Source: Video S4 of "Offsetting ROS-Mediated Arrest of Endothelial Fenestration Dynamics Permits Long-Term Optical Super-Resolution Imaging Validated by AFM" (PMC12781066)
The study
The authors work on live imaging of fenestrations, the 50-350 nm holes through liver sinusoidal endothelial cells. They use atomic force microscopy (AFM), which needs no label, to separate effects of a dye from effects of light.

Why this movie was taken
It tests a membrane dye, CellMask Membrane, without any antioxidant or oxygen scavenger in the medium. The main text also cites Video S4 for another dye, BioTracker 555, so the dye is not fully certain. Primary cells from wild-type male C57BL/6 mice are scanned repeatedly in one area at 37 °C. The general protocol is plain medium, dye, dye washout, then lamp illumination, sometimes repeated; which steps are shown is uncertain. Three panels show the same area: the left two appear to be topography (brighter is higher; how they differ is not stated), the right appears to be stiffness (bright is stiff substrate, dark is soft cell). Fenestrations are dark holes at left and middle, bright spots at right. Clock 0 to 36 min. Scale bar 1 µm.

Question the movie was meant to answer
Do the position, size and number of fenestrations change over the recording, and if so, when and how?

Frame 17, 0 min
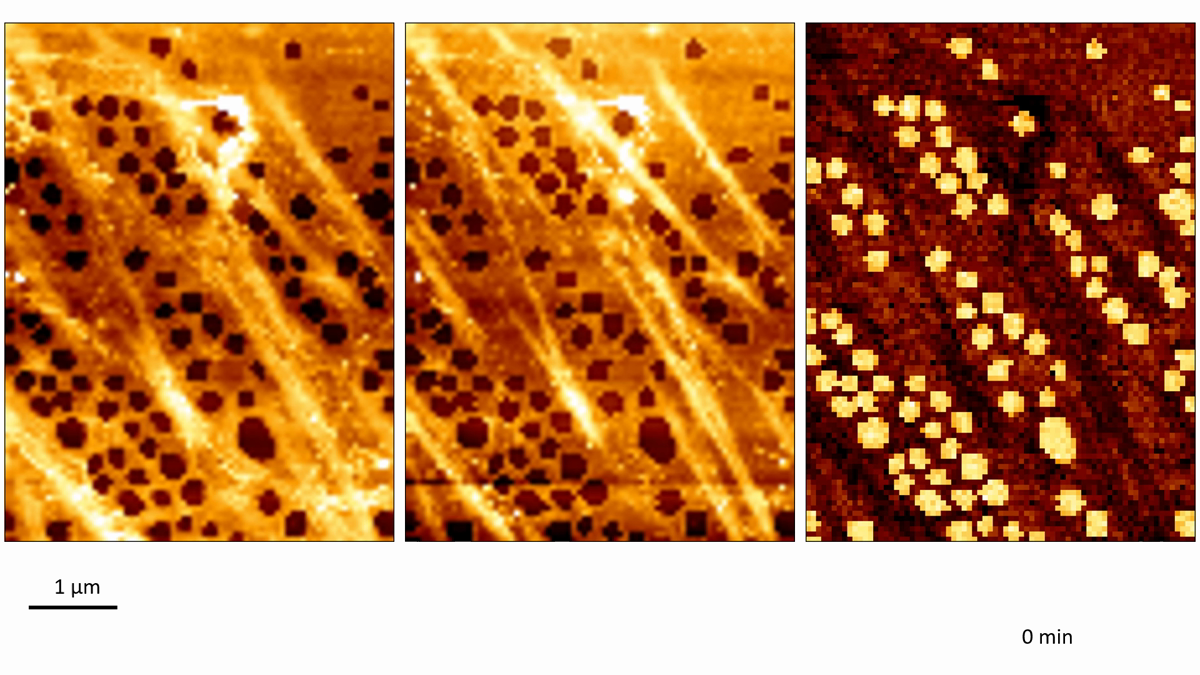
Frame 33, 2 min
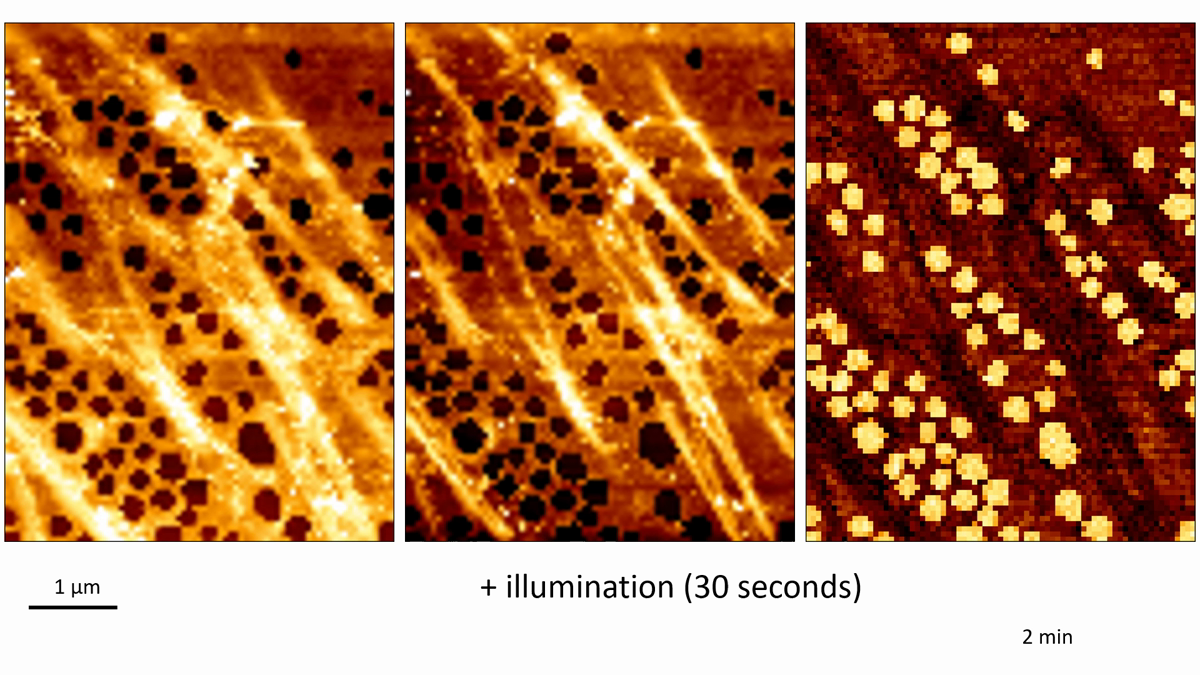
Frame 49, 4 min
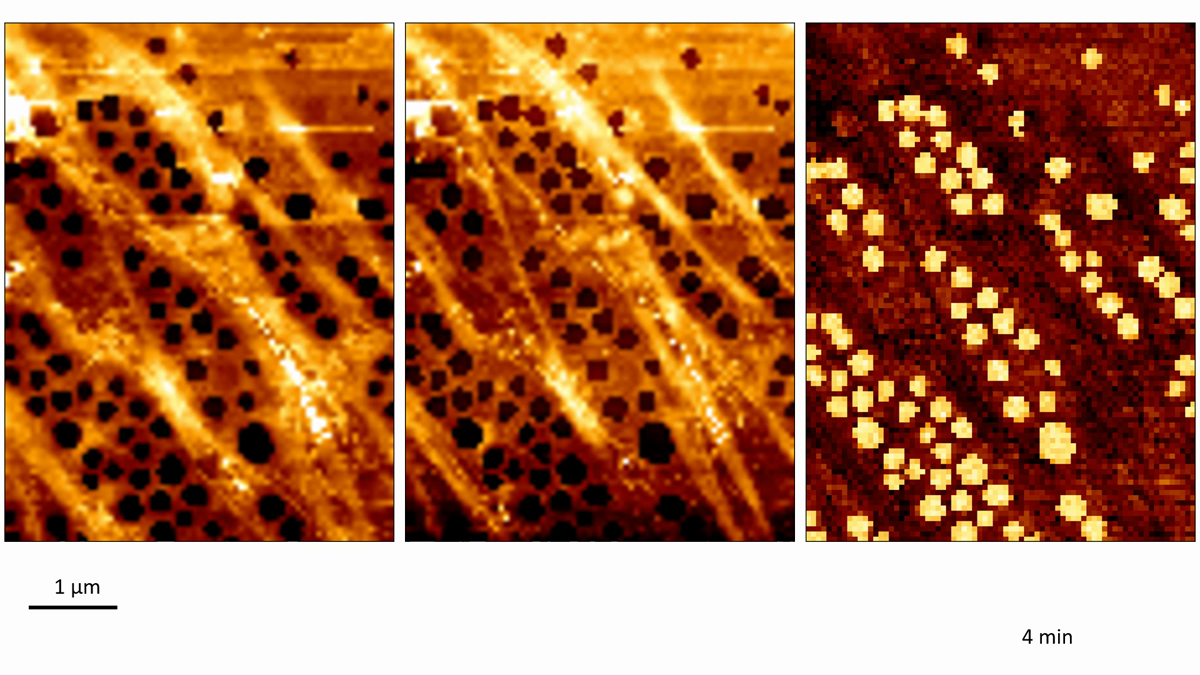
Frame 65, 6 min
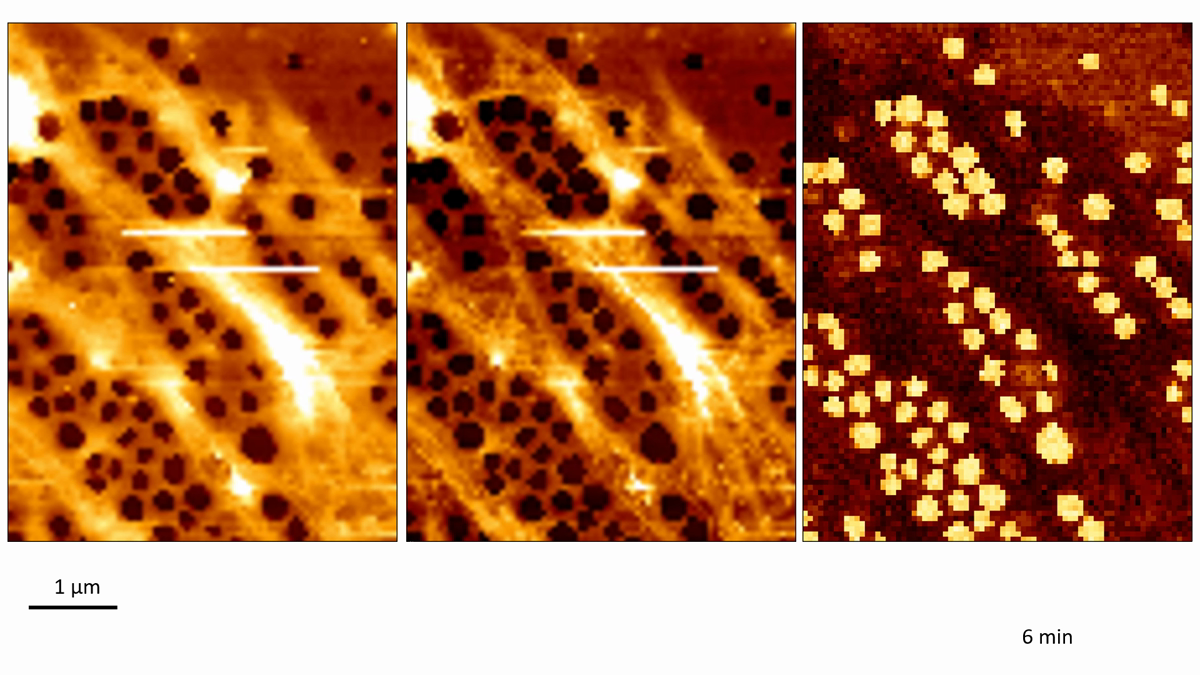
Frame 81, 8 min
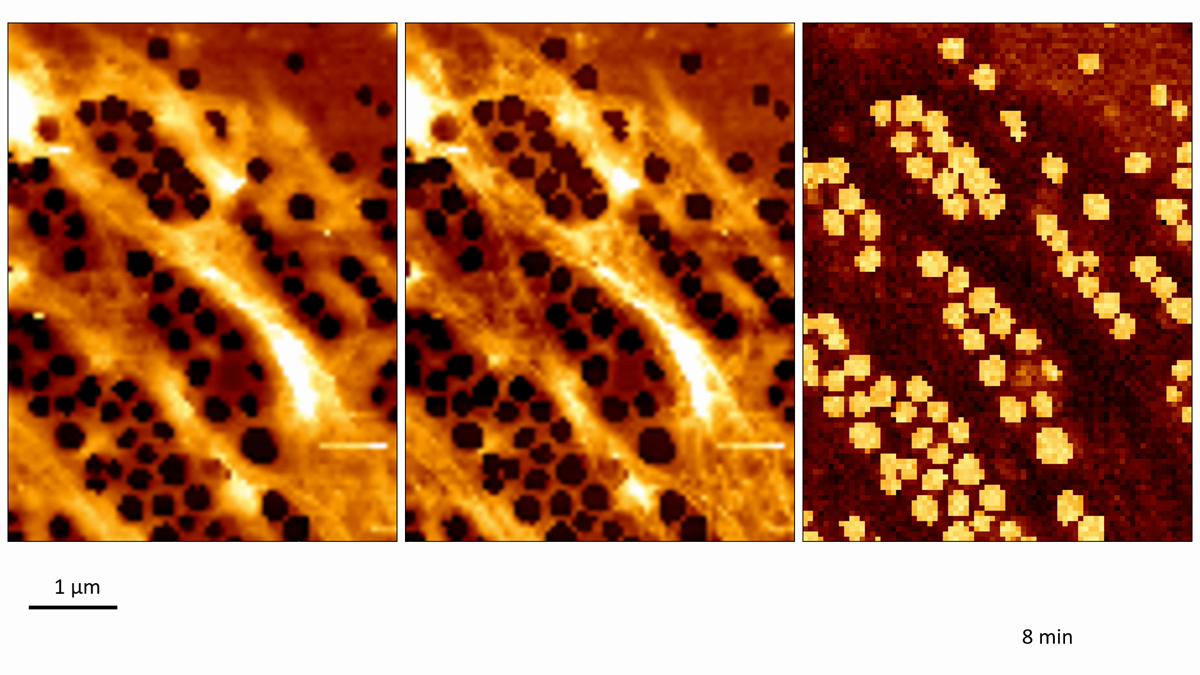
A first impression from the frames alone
Straight fibres are lost together between 4 and 8 min and replaced by broad soft ridges, without loss of fenestrations. Seen: several thin straight ridges are present at 0-4 min. By 6-8 min most have faded, leaving smooth broad ridges framing rounded plates. Fenestrations survive. Established: stress fibres resist deformation and actin regulates fenestrations. Inference: tension-bearing bundles may have been released or disassembled within minutes of the first exposure, while the actin supporting pore rims survived, implying two actin pools of different sensitivity. Changed tip loading could also hide fibres.

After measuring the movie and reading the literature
Surface fibres fade after light, pores remain
In one dyed liver vessel cell, 8 of 10 thin straight surface ridges lost more than half of their contrast within about four minutes of the first light flash and most never came back, while nearly all pores stayed; whether the fibres themselves were lost is untested.

First, what is missing. This is one cell with no repeat, no actin label, no force curves and no unilluminated control. Cause and mechanism are therefore untested.

Seen: before and just after the first light pulse, thin straight cords cross the field between groups of pores, sharpest in the middle height panel. Ten cord segments traced at 0 and 2 min were followed at fixed positions. Mean contrast fell from 1.84 at 2 min to 1.09 at 4 min, 0.53 at 6 min and 0.24 at 12 min, reaching the null (0.02 +/- 0.14) by about 20 min. Eight of ten segments lost more than half by 6 min; measured from the unbiased 4 min scan, six of ten did. A whole-field shift does not restore the contrast, though some single cords may have moved or broadened. Broad ridges stand out from 6 min. The observation holds, but fading starts by 4 min and is uneven.

Pores mostly stayed: 78, 76, 75, 78, 74 at 0-8 min, dipping to 67-68 at 18-28 min, perhaps by merging, and 73 at 36 min. Total pore area was flat to 6 min, then rose; isolated pores may widen slightly already at 6 min. At 32 min pore area was near its start, but the cords had not returned.

Is it the instrument? Stiffness-panel edges stay sharp across the step and pores look larger, which speaks against a blunt tip. Against that, height-panel edges soften between 2 and 4 min, and the displayed stiffness of bare glass drifts. Cord visibility depends on loading force, and the two height panels converge abruptly (0.78 to 0.96). This fits lost or slack bundles, a swollen surface over intact ones, or a changed force.

I put stress-fibre loss or slackening at 0.45, hidden fibres at 0.25, changed force or readout at 0.22, tip at 0.08. Two actin pools of different sensitivity is not tested.

In the BioTracker + NAC movie, cords remain after two illuminations, but dye and antioxidant both differ.

The paper prints these images in Fig. S12 and its caption discusses only pores. It reports softening with another dye, yet says ROS leave actin largely unchanged. That tension is the useful point. The nearest opened paper, PMC5554186, shows live LSEC stress fibres and rapid pore changes after an actin drug. Light damage to actin bundles is a known kind of effect (general knowledge); a limited search found no report in live LSECs. Actin staining at 0-6 min, or force curves replotted at one load, would decide.

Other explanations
1) Fibres hidden, not lost: swelling, thickening or a tauter membrane over intact bundles (~0.25). For: broad smooth ridges, growing dome, falling pixel noise (left noise/SD 0.29 at 4 min, 0.14 at 6, 0.04 late) and converging height panels. Against: pores do not close and some cords persist. Not excluded. 2) Lower loading force or changed height reconstruction (~0.22). For: fibre visibility in these cells depends on load; sharp step in panel correlation; drifting displayed glass stiffness. Against: fading already at 4 min, segment-specific survival, no abrupt row step, no return over 15 later scans, only a small stiffness step from 4 to 6 min (cell 0.126 to 0.118, hole 0.738 to 0.729, uncalibrated). 3) Tip blunting or contamination (~0.08). For: softer hole edges in the height panels, and stiffness edges 0.50 to 0.45 later. Against: pores look larger, not smaller, and 1-2 px walls between pores stay visible. 4) Drift or display scaling alone: rejected by registration, shift search and two normalisations.

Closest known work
Nearest opened paper: PMC5554186 (passages): live AFM of LSECs showing stress fibres beside pores; cytochalasin B, which disrupts actin, rapidly widens sieve plates and adds pores; fibre visibility depends on load. Same: imaging, cell type, link of actin to pores within minutes. Differs: drug, gain of pores, no dye or light. Left as new: the fibre fade after dye plus light, its timing against pore size, and its non-return, in one cell. PMC12781066 (source, opened): same images in Fig. S12, softening with another dye; no fibre description found in the passages read. PMC7311612 (opened, passages): 200-300 pN shows stress fibres and pore rings; supports the force rival. PMC9456121 (opened, passages): well-fenestrated LSECs are thought to have relaxed actin with limited stress fibres; no light stress. Not opened, abstract only: PMC9655257 (photosensitiser ROS produces stress fibres, opposite direction), PMC4869747 (stress-fibre amount and stiffness by AFM).

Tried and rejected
Row-by-row noise was checked for a mid-scan switch; no abrupt row step. Connected-component pore counts (72 falling to 26) were rejected because widened pores merge; distance-transform peaks were used but also dip to 67-68. Whole-field shift search rejected drift. In the single-segment shift search several segments regain contrast about 1 at 6-12 min with shifts of up to 3 px; this may be neighbouring broad ridges, but local displacement or broadening of some cords is not excluded. Orientation coherence hardly changed at first (0.58, 0.60, 0.51, 0.45, 0.49), because broad ridges share the direction. High-pass pattern correlation with the 2 min scan falls to 0.32 at 6 min, not to zero. Absolute heights and stiffness were not used: colours are rescaled. Ridge ratios in the other movies are rough, with estimated scale and a percentile hole mask.

